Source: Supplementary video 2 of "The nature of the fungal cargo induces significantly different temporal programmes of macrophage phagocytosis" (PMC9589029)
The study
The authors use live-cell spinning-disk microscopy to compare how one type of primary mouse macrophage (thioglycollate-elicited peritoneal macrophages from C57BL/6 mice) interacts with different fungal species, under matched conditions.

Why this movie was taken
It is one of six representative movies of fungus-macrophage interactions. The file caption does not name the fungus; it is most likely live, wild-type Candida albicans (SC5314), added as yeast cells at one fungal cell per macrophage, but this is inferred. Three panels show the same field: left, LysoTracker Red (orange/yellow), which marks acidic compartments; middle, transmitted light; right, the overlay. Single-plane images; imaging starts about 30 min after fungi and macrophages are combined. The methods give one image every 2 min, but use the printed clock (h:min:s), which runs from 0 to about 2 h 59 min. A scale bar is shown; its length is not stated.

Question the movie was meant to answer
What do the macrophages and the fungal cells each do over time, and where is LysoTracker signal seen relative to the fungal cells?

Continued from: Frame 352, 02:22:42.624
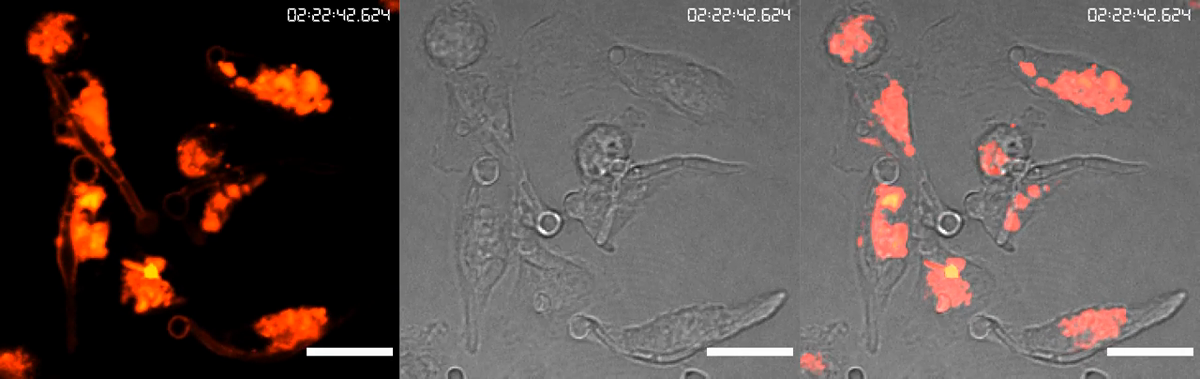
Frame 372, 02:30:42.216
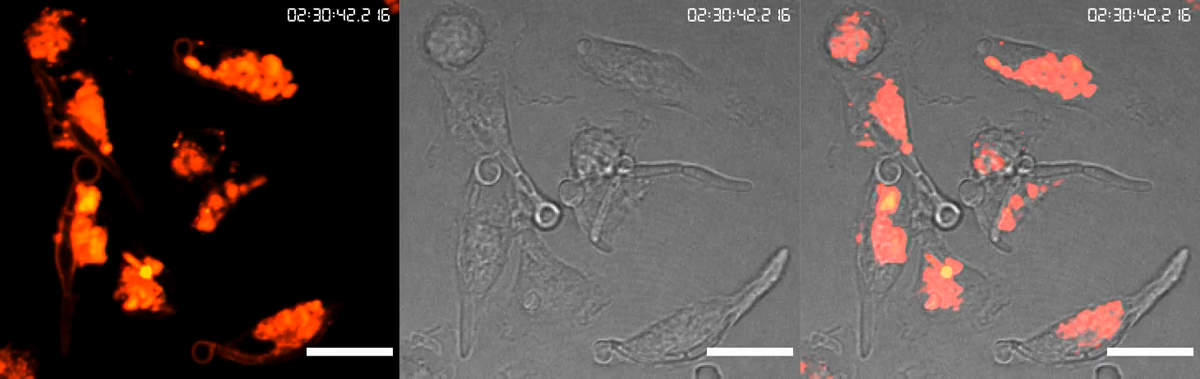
The macrophages keep carrying their fungi, and the lower-right one visibly repositions its cargo. Its yeast end moves one way while its far tip swings the other, so the cell pivots and straightens with the LysoTracker rim intact. Actin contractility and the hypha's stiffness probably both contribute.

The paired-ring macrophage's larger yeast rim and nearby hyphal lines vanish by 2:24:42 and stay absent, although its lysosomes remain bright and the yeast is still visible in transmitted light. At 2:26:44, however, the outer stretch of the hyphal sheath alone is visible. A sheath acidic at its far end but missing near the yeast is best explained by a tilted hypha crossing the plane. Its hypha-containing process reaches slightly farther, so slow growth may continue, although cell movement could do this. The elongated macrophage's sheath also dims as its walled filament becomes sharper in transmitted light, again favouring a focal shift.

The upper-right macrophage's lysosomes close the gap to its persistent yeast rim but remain distinct, so full fusion is not shown. The left macrophage's rim and sheath also persist, as does the lower-centre cell's dye-filled fungus.

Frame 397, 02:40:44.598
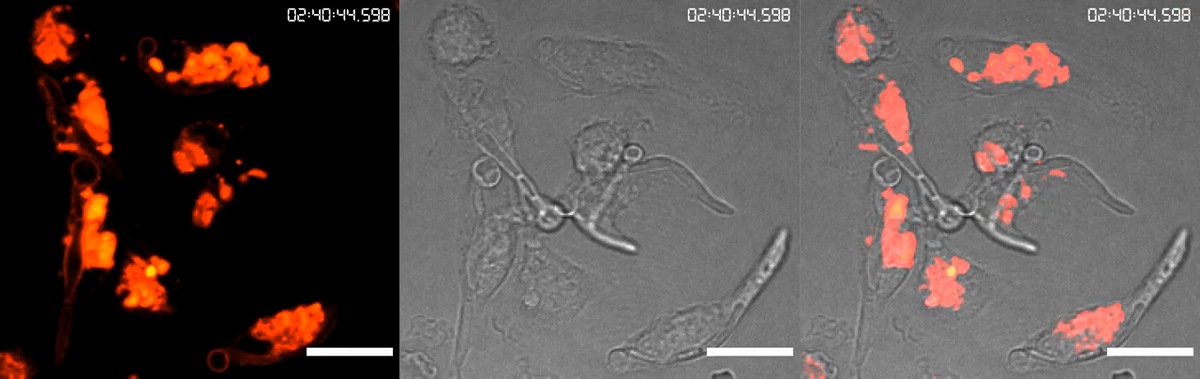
The paired-ring macrophage's larger fungus is still wholly enclosed in an acidic compartment. At 2:36:43 a LysoTracker ring surrounds its yeast and paired lines follow its bent hypha all the way to the tip. The elongated macrophage's sheath simultaneously rejoins a faint outline around the junction yeast, and the upper-right yeast, swung away from its lysosomes, also shows a rim. By 2:38:43 these outlines have mostly gone together; the upper-right rim is back at 2:40:44. Such brief, shared appearances fit a focal shift better than uptake and rupture. The smaller yeast beside the central macrophage has no ring in that frame, so whether it remains acidified is unclear.

A second filament from the larger yeast, whose blunt tip had projected from the cell's lower end, swings outward past the junction yeast and becomes strongly refractile. The smaller yeast's stiff rod stays across the cell and meets it. Macrophage traction or hyphal stiffness may be turning the filament, but tilting prevents a growth estimate. The long hypha bends downward without clear lengthening, while nearby lysosomes spread into separate bodies.

In the upper-right macrophage, one lysosome stays beside the yeast without visible complete fusion. The left macrophage's rim and sheath persist.

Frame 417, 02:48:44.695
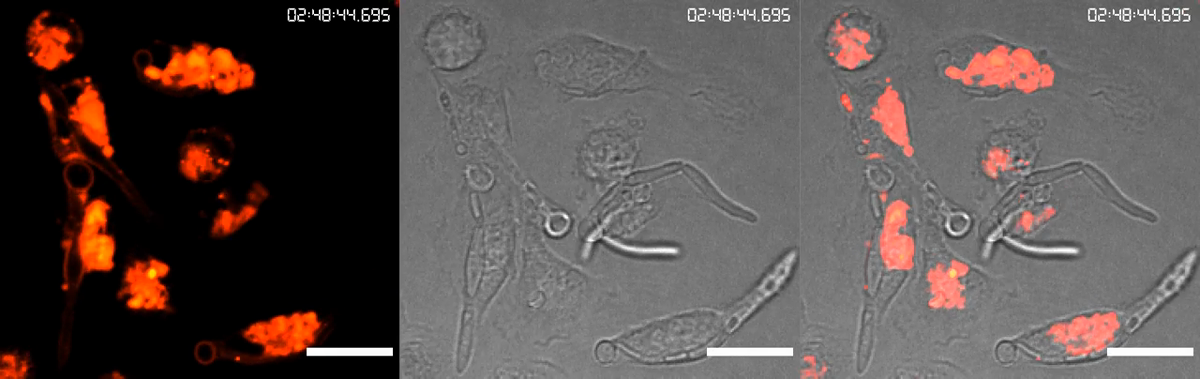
The paired-ring macrophage is moving away from the junction yeast and dragging its fungal load. The refractile filament's near end, beside that yeast at 2:40:44, is clearly separated by 2:48:44, while its far tip moves outward and it swings flatter. The smaller yeast is meanwhile drawn from the central macrophage's margin into the cell body. Actin-driven traction probably moves them, since such a short-term shift of whole filaments is not tip growth.

The hypha in the long process becomes sharply kinked from about 2:42. Macrophages are known to fold *C. albicans* hyphae using actomyosin [PMC8053999], which is a plausible cause here, though bending, cell movement and growth cannot be separated. Its lysosomes regroup into a row along the fungi without forming a clear rim.

In the elongated macrophage, part of the small fungus's sheath changes at 2:48:44: an elongated segment that had a dark interior starts to fill with LysoTracker, and the same segment turns dark and granular in transmitted light. Dye may be entering the fungal filament. Its other hyphal sheath again extends toward the junction.

The left, upper-right and lower-right yeast rims persist; the upper-right macrophage's detached lysosome rejoins its cluster.

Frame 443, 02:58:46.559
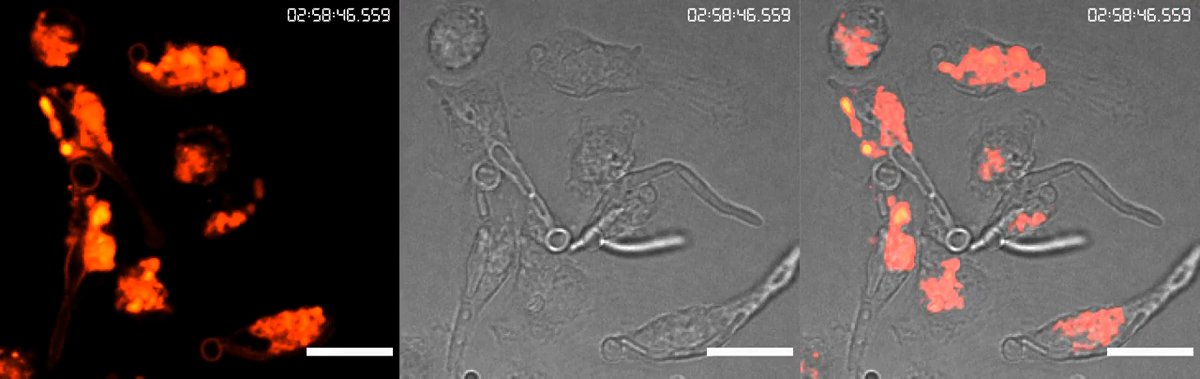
The elongated macrophage has probably killed its smaller fungus. Dye that began to fill one segment at 2:48:44 occupies the whole filament by 2:50:43 and spreads into the small yeast body between 2:50:43 and 2:52:44, turning a dark lumen into a solid bright one. Transmitted light shows the matching filament dark and granular. Dye entry with such refractive change marks loss of viability in other *C. albicans* work [PMC11482207], although no separate death marker is present here. The same macrophage's larger hypha, only a few micrometres away, keeps a dark interior within its sheath, which nearly disappears at 2:50:43, returns by 2:52:44 and finally reaches faintly to the junction yeast. Death therefore strikes one fungus rather than every fungus in the cell.

That junction yeast again touches the paired-ring macrophage's fungal bundle. The long kinked hypha barely extends, its outline now out of view in LysoTracker. The lower-right hypha's tip leaves the field.

The lower-centre macrophage's bright spot dims into its cluster, leaving the first fungus's remnant in transmitted light.

The movie ends with a mixed outcome: three fungi have filled with dye and probably died, while others keep dark interiors inside acidic rims and sheaths. No macrophage visibly lyses.

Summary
Macrophages engulf the fungus, probably *C. albicans*, and acidify the phagosome around it, while the fungus germinates and elongates. From other work, V-ATPase pumping and lysosome fusion drive acidification. One macrophage already holds two thinly ringed fungi at 0 min, and some fungi carry germ tubes from the start. Between about 10 and 36 min, the left, elongated and upper-right macrophages acquire germinated cells, and LysoTracker rims appear within minutes of contact; the elongated one takes two fungi, and the lower-centre one probably adds a second. By 1:12 the lower-right macrophage has ingested one too. Hyphae grow inside acidic sheaths: the left fungus's yeast-to-tip distance roughly doubles from 44 min to 2:17, and the paired-ring macrophage's long hypha nearly doubles from 1:04 to 2:22, both slowing later. Three fungi instead fill with dye and probably die: two in the lower-centre macrophage (from 38 min and 1:28) and the small one in the elongated macrophage (2:48 to 2:52). Macrophages stretch, pivot, bend and drag their cargo. Rims vanish and return, which favours focal shifts over rupture. The movie ends at 2:58 with a mixed outcome.

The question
Macrophages capture, acidify, reposition and probably kill some fungi, while other fungi form hyphae that grow despite uptake. LysoTracker is brightest in lysosome clusters and dye-filled fungi, and thinner around yeast bodies (44:29, 1:36:38) and along hyphae (2:16:42, 2:22:42, 2:36:43), where a faint double outline reaches even the tip of the longest hypha. Living-looking fungi keep dark interiors. In other work, dye entry into *C. albicans* coincided with growth arrest, altered refractivity and loss of a cytoplasmic reporter [PMC11482207]; here the first two are seen, so killing is probable rather than proven. The upper-left and central macrophages never visibly hold a rimmed fungus. A single plane cannot settle phagosome sealing or leakage, and tilting makes hyphal lengths approximate.

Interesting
1. Only three of about nine rimmed fungi fill with dye, after very different times, and the small fungus in the elongated macrophage does so while its long neighbour in the same cell does not. Dye spreads from its filament to its yeast body within about four minutes. The pattern is clear; the cause is not. A cytoplasmic fungal reporter, a membrane-impermeant death dye and oxidase or protease inhibitors would test it.

2. A lengthening hypha stays inside a sheath reaching its tip, although the sheath is much dimmer far from the yeast. Membrane supply may keep pace with growth while acidity or lumen volume falls outward; tilt could also dim it. Z-stacks with a membrane marker, LAMP1 imaging, a ratiometric pH probe on the wall and galectin-3 for damage would distinguish these.

3. Macrophages become spindle-shaped along hyphae, especially the lower-right cell, which was rounded at the start, and one hypha becomes sharply kinked. Hyphal stiffness could impose the shape, and actomyosin could bend the hypha, as macrophages do elsewhere [PMC8053999]. The association is fairly clear; causation is not. Compare yeast-locked mutants, killed hyphae and actomyosin inhibitors added after uptake.

